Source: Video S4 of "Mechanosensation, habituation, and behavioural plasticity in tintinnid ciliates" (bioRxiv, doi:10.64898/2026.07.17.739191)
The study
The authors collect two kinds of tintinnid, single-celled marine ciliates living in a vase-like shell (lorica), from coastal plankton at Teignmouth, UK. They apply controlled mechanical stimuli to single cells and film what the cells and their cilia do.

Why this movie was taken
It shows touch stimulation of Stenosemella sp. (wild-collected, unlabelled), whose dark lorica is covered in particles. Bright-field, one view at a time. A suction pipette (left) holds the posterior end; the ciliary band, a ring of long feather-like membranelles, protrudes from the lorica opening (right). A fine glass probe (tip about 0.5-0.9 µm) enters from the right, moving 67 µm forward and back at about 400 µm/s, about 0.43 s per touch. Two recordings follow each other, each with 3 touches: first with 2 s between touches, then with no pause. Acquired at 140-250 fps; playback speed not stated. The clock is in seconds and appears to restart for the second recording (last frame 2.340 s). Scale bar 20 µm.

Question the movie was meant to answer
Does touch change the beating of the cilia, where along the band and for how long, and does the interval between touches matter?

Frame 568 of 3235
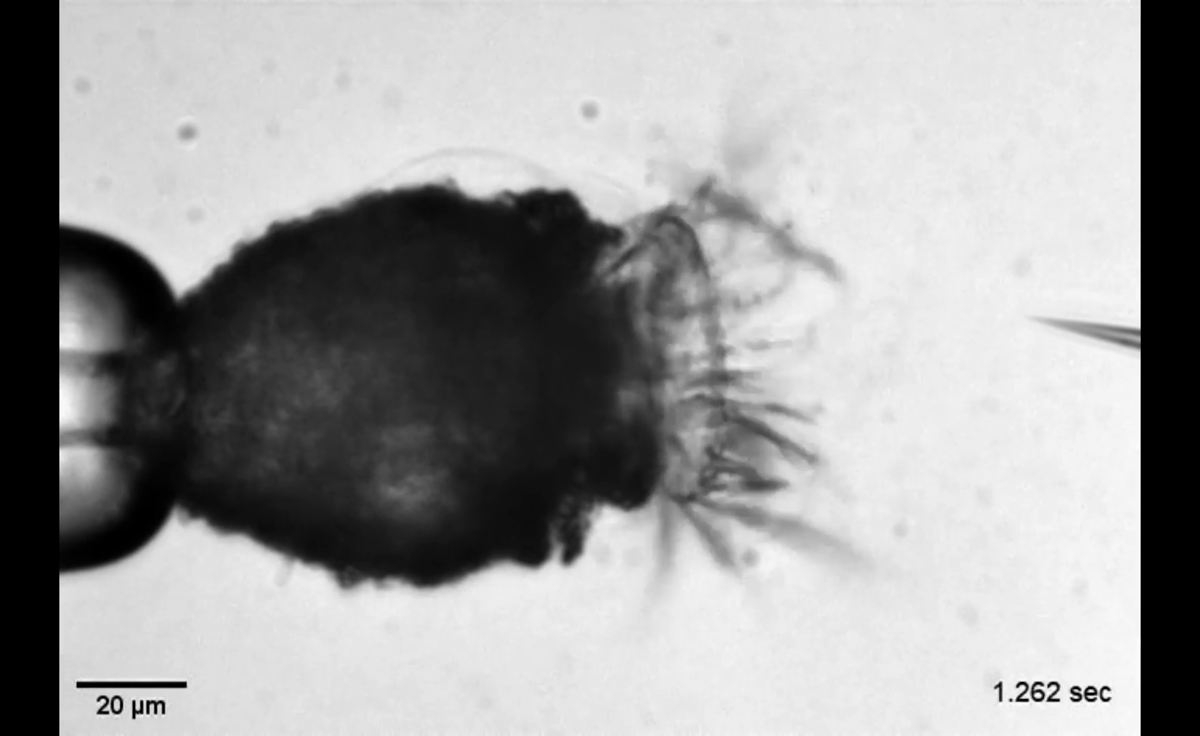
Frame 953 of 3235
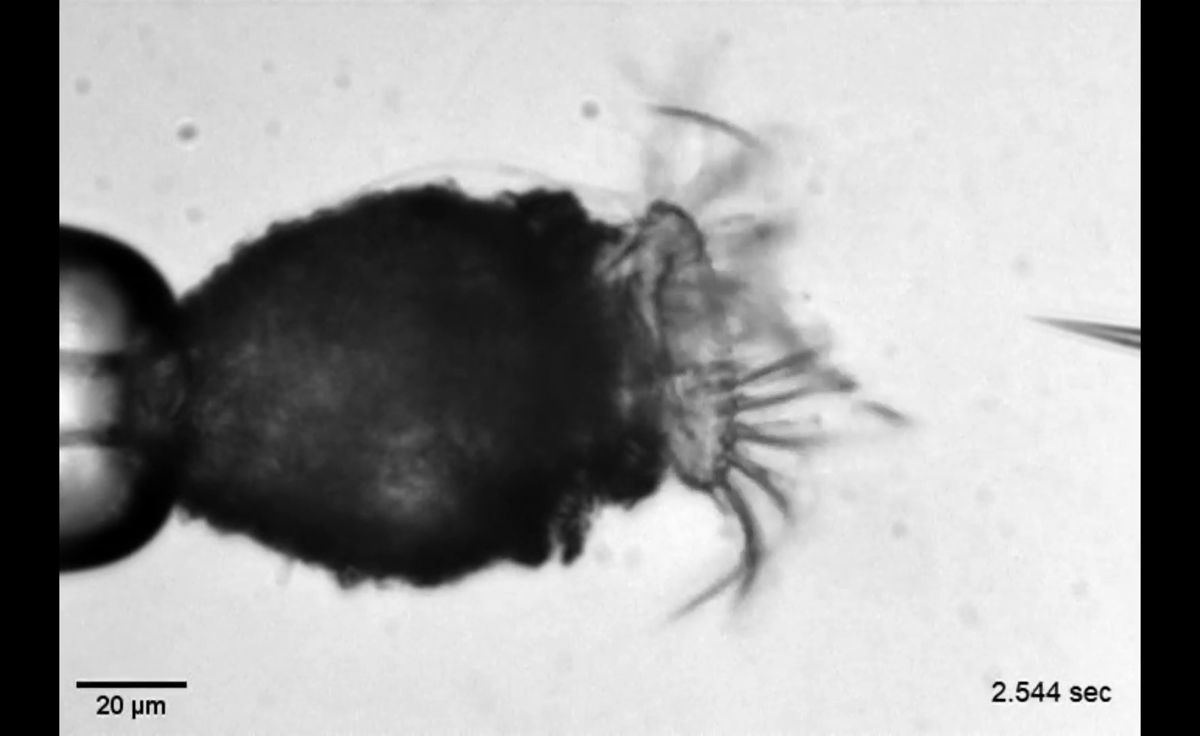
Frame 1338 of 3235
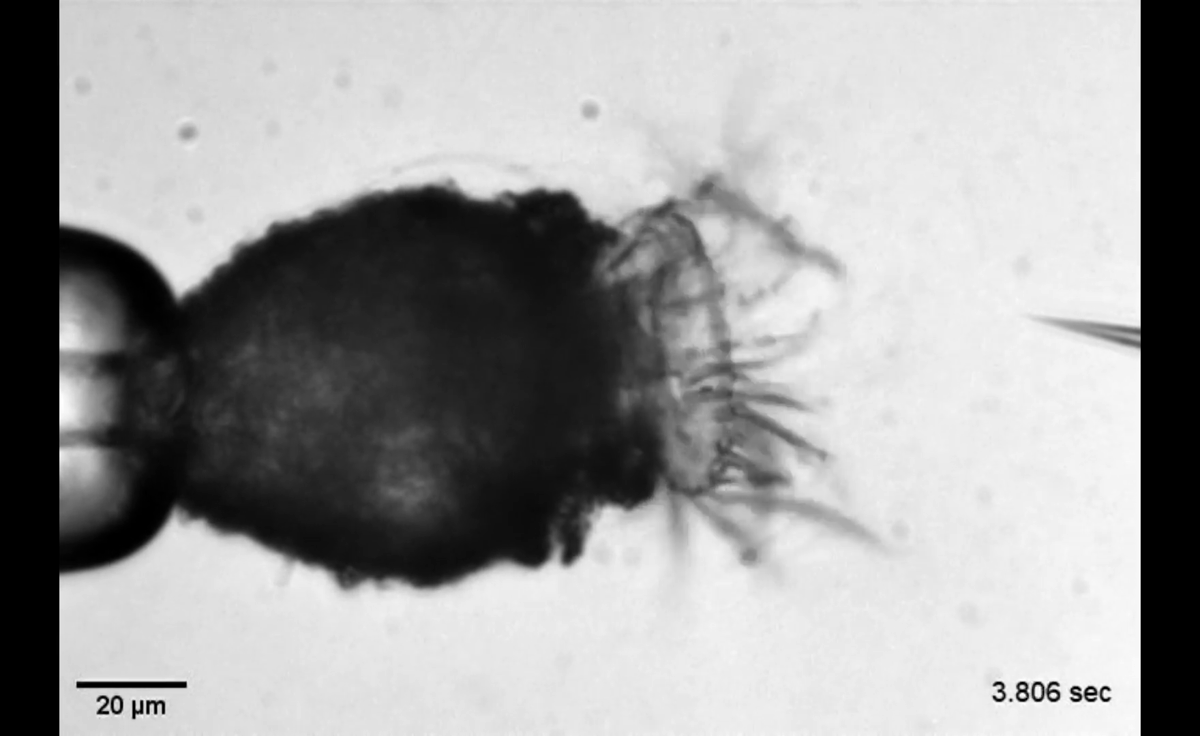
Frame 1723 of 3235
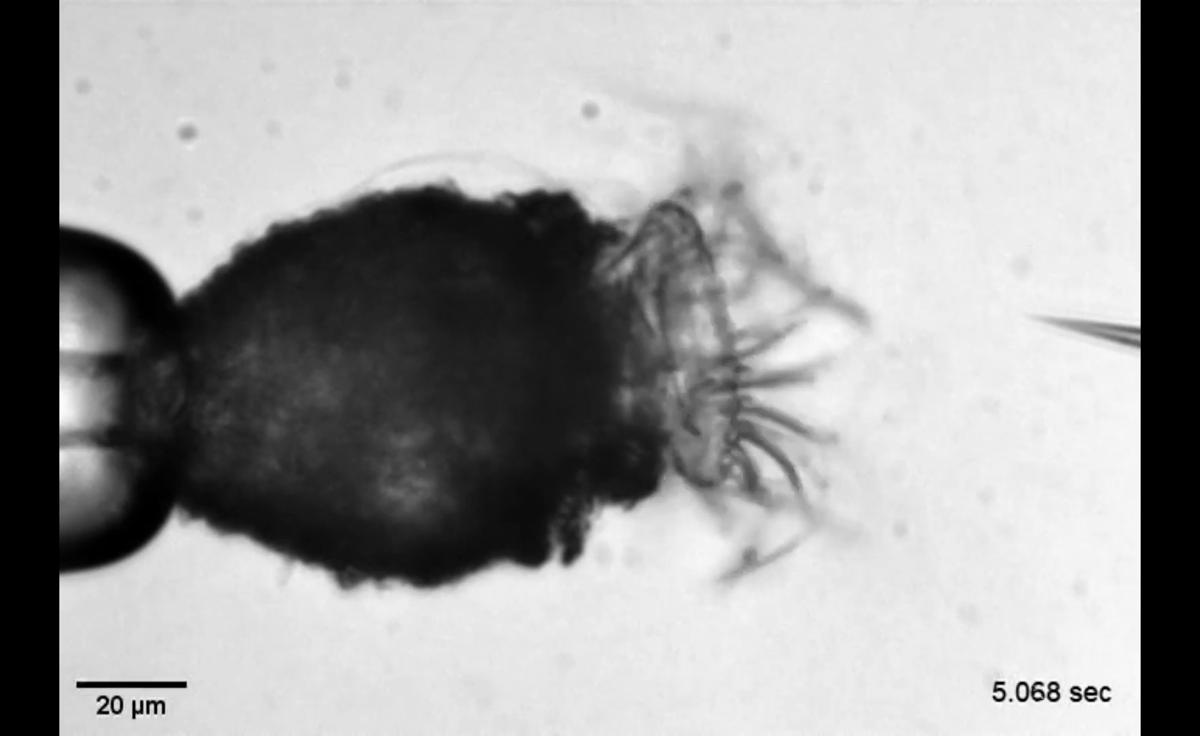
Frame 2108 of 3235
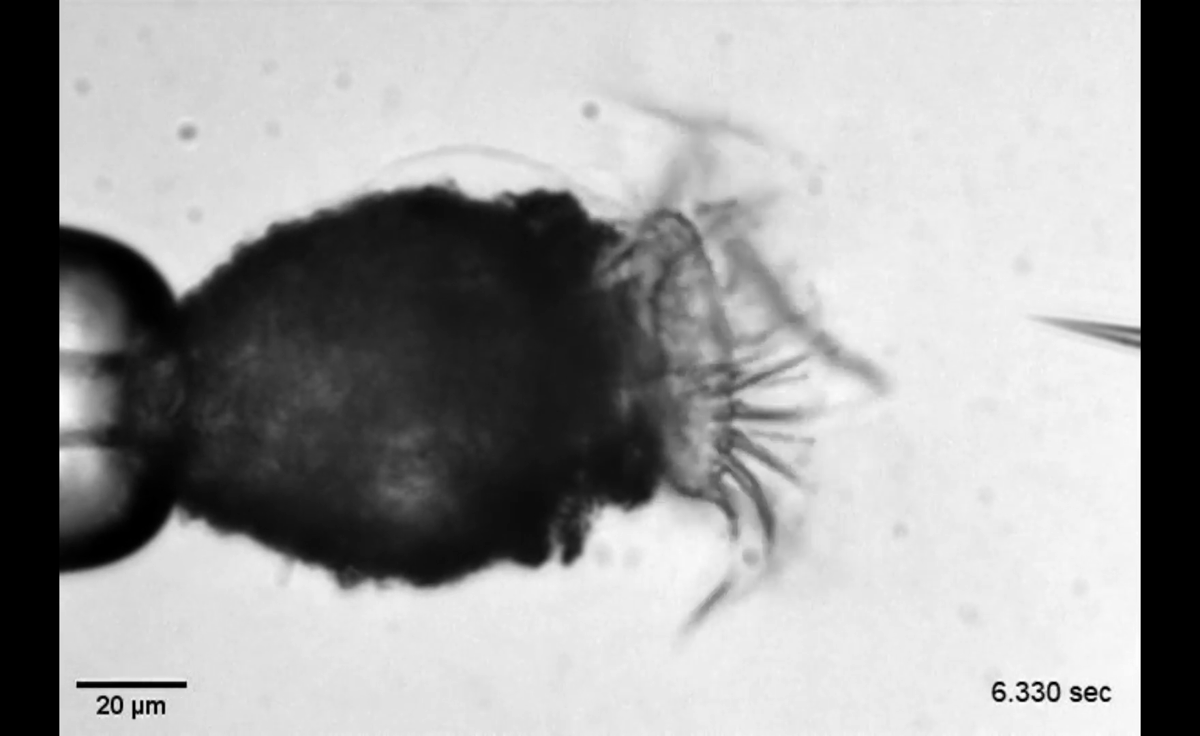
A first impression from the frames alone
Touching the outer blades switches the whole visible band within one sampled step, before the probe reaches the oral rim. Frames: at 0.611, 3.037 and 5.482 s the flank away from the probe changes to straight-bunched or hooked blades while the tip is still roughly 30-40 µm from the rim. No travelling delay from the touched side is resolved at 0.02 s. Inference: the blades themselves, or water pushed ahead of the probe, may carry the mechanosensory input, and a cell-wide electrical signal could distribute it. Established: calcium-dependent reversal after anterior contact is known in Paramecium, but there the sensing is attributed to the cell membrane, so sensing through the cilia would be a notable difference.

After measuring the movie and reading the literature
Near-touch of outer cilia flips whole ring
In one shelled ciliate filmed through three touches, the visible ring of cilia changed its beat within 0.02-0.04 s each time, as a glass tip reached the cilia's outer ends and before it reached the cell, as the authors already report.

A tintinnid swims and feeds with a ring of long compound cilia. The first reader noticed that when a glass tip approaches, even the far cilia change their beat while the tip is still short of the cell's rim. This holds in 3 of 3 touches of one Stenosemella recording.

What cannot be decided comes first. There is no near-miss stroke, voltage trace or kHz imaging, so contact versus flow, the nature of the spreading signal and the sensor's location are untested.

What is seen: compared with the cell's undisturbed beat, every region leaves its normal pattern within one 0.0197 s step in touches 1 and 3. In touch 2 the far and middle regions change one sample before the probe side. The middle-region drop is clear every time; the far-region drop is smaller and, in touch 2, close to baseline outliers. The lorica does not jolt.

Automatic tracking put the tip 5-11 µm beyond the cilia at onset, which would have favoured flow sensing. That was an error: the fine tip is faint and lies 30-40 px further in. Corrected, onset falls with the tip about 23-40 µm from the rim, at the edge of the blades' sweep.

Elsewhere, Video 3 (Schmidingerella) repeats it in 3 of 3 touches and in one further touch by eye, though two show a correlation drop one sample before visible contact. In Video 5, late in habituation, 6 of 10 strokes enter the band without disturbing the far flank, 1 is intermediate and 3 are disturbed. So a stroke need not deflect far cilia passively, at least in that species. The early strokes could not be scored. In the second main recording only the first touch is scorable, and narrowly.

The interpretation is partly supported. The disturbance arrives at the cilia; whether the cilia transduce it is unknown. A blade is a lever, and in Paramecium deciliated cells stay mechanosensitive, with channels on the basal membrane. Electrical distribution is inferred.

The source paper already states all of this: reversal triggered as the probe enters the band but before cell contact, a sensor perhaps within the cilia, and simultaneous whole-band reversal. Fig. 2F and 2H plot it, Fig. S2 shows it at three touch sites, and Figs 3 and S3 extend it to 53 recordings of 7 cells, with a few weak responders. Nothing beyond a tip-position bracket is new.

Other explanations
1. Flow ahead of the probe, no contact (0.1). FOR: touch 3 and recording 2 begin with the tip at or just beyond the faint sweep edge, gap about 0-3 µm; Video 3 touches 1 and 3 show a correlation drop one sample before visible contact. AGAINST: the larger 5-11 µm gap was a tracking error; touch 1 still normal with the tip at x=877. Decisive test (near miss) cannot be run.
2. Spontaneous reversals coinciding (<0.01 for 3 of 3): baseline between touches stays repeatable and changes are stroke-locked. The paper does record spontaneous ones (Fig. S1C).
3. Passive deflection of far cilia (0.03): 6 of 10 late strokes leave the far flank unchanged, 1 of 10 is intermediate, 3 of 10 disturbed. Control is another species.
4. Vibration at motor start (0.04): lorica shift at most 0.04 px; faster vibration not excluded.
5. Slow wave from the touched side: not seen in 3 of 3; faster than ~20 ms untestable.

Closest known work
Nearest: the source preprint 10.64898/2026.07.17.739191 (opened): same observation, same inference, more cells. Left as new: nothing beyond a per-touch tip bracket (about 23-40 µm from rim).
PMC8208649, Paramecium review (opened): local touch opens mechanosensitive channels, depolarises an essentially isopotential cell, reverses cilia. Differs: channels there lie on the basal membrane, deciliated cells remain sensitive, and cilia transfer and filter stimuli.
PMC9946239 and PMC10206458 (not opened, abstracts only): Paramecium avoiding reaction; in the latter two thirds of contact-triggered reactions are delayed by ~150 ms, unlike here.
Favella intracellular recordings (source reference 52): known only through the source, not found in searches, not opened.

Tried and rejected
Pre-contact triggering with a 5-11 µm gap: rejected after re-measuring the faint tip. Earlier onset with each touch: brackets overlap. Far-before-near order: 1 of 3 touches, one sample, phase can explain it. Holder jolt: not detected. Video 3 tip tracking merged with cilia, replaced by line profiles. First Video 5 measurement used wrong regions, redone. Video 5 early strokes: the repeatability score hardly separates strokes (0.56-0.70) from gaps (0.64-0.74), so it does not show early responses. Correlation onset in Video 3's second recording and in main recording 2, touches 2-3: baseline unusable.

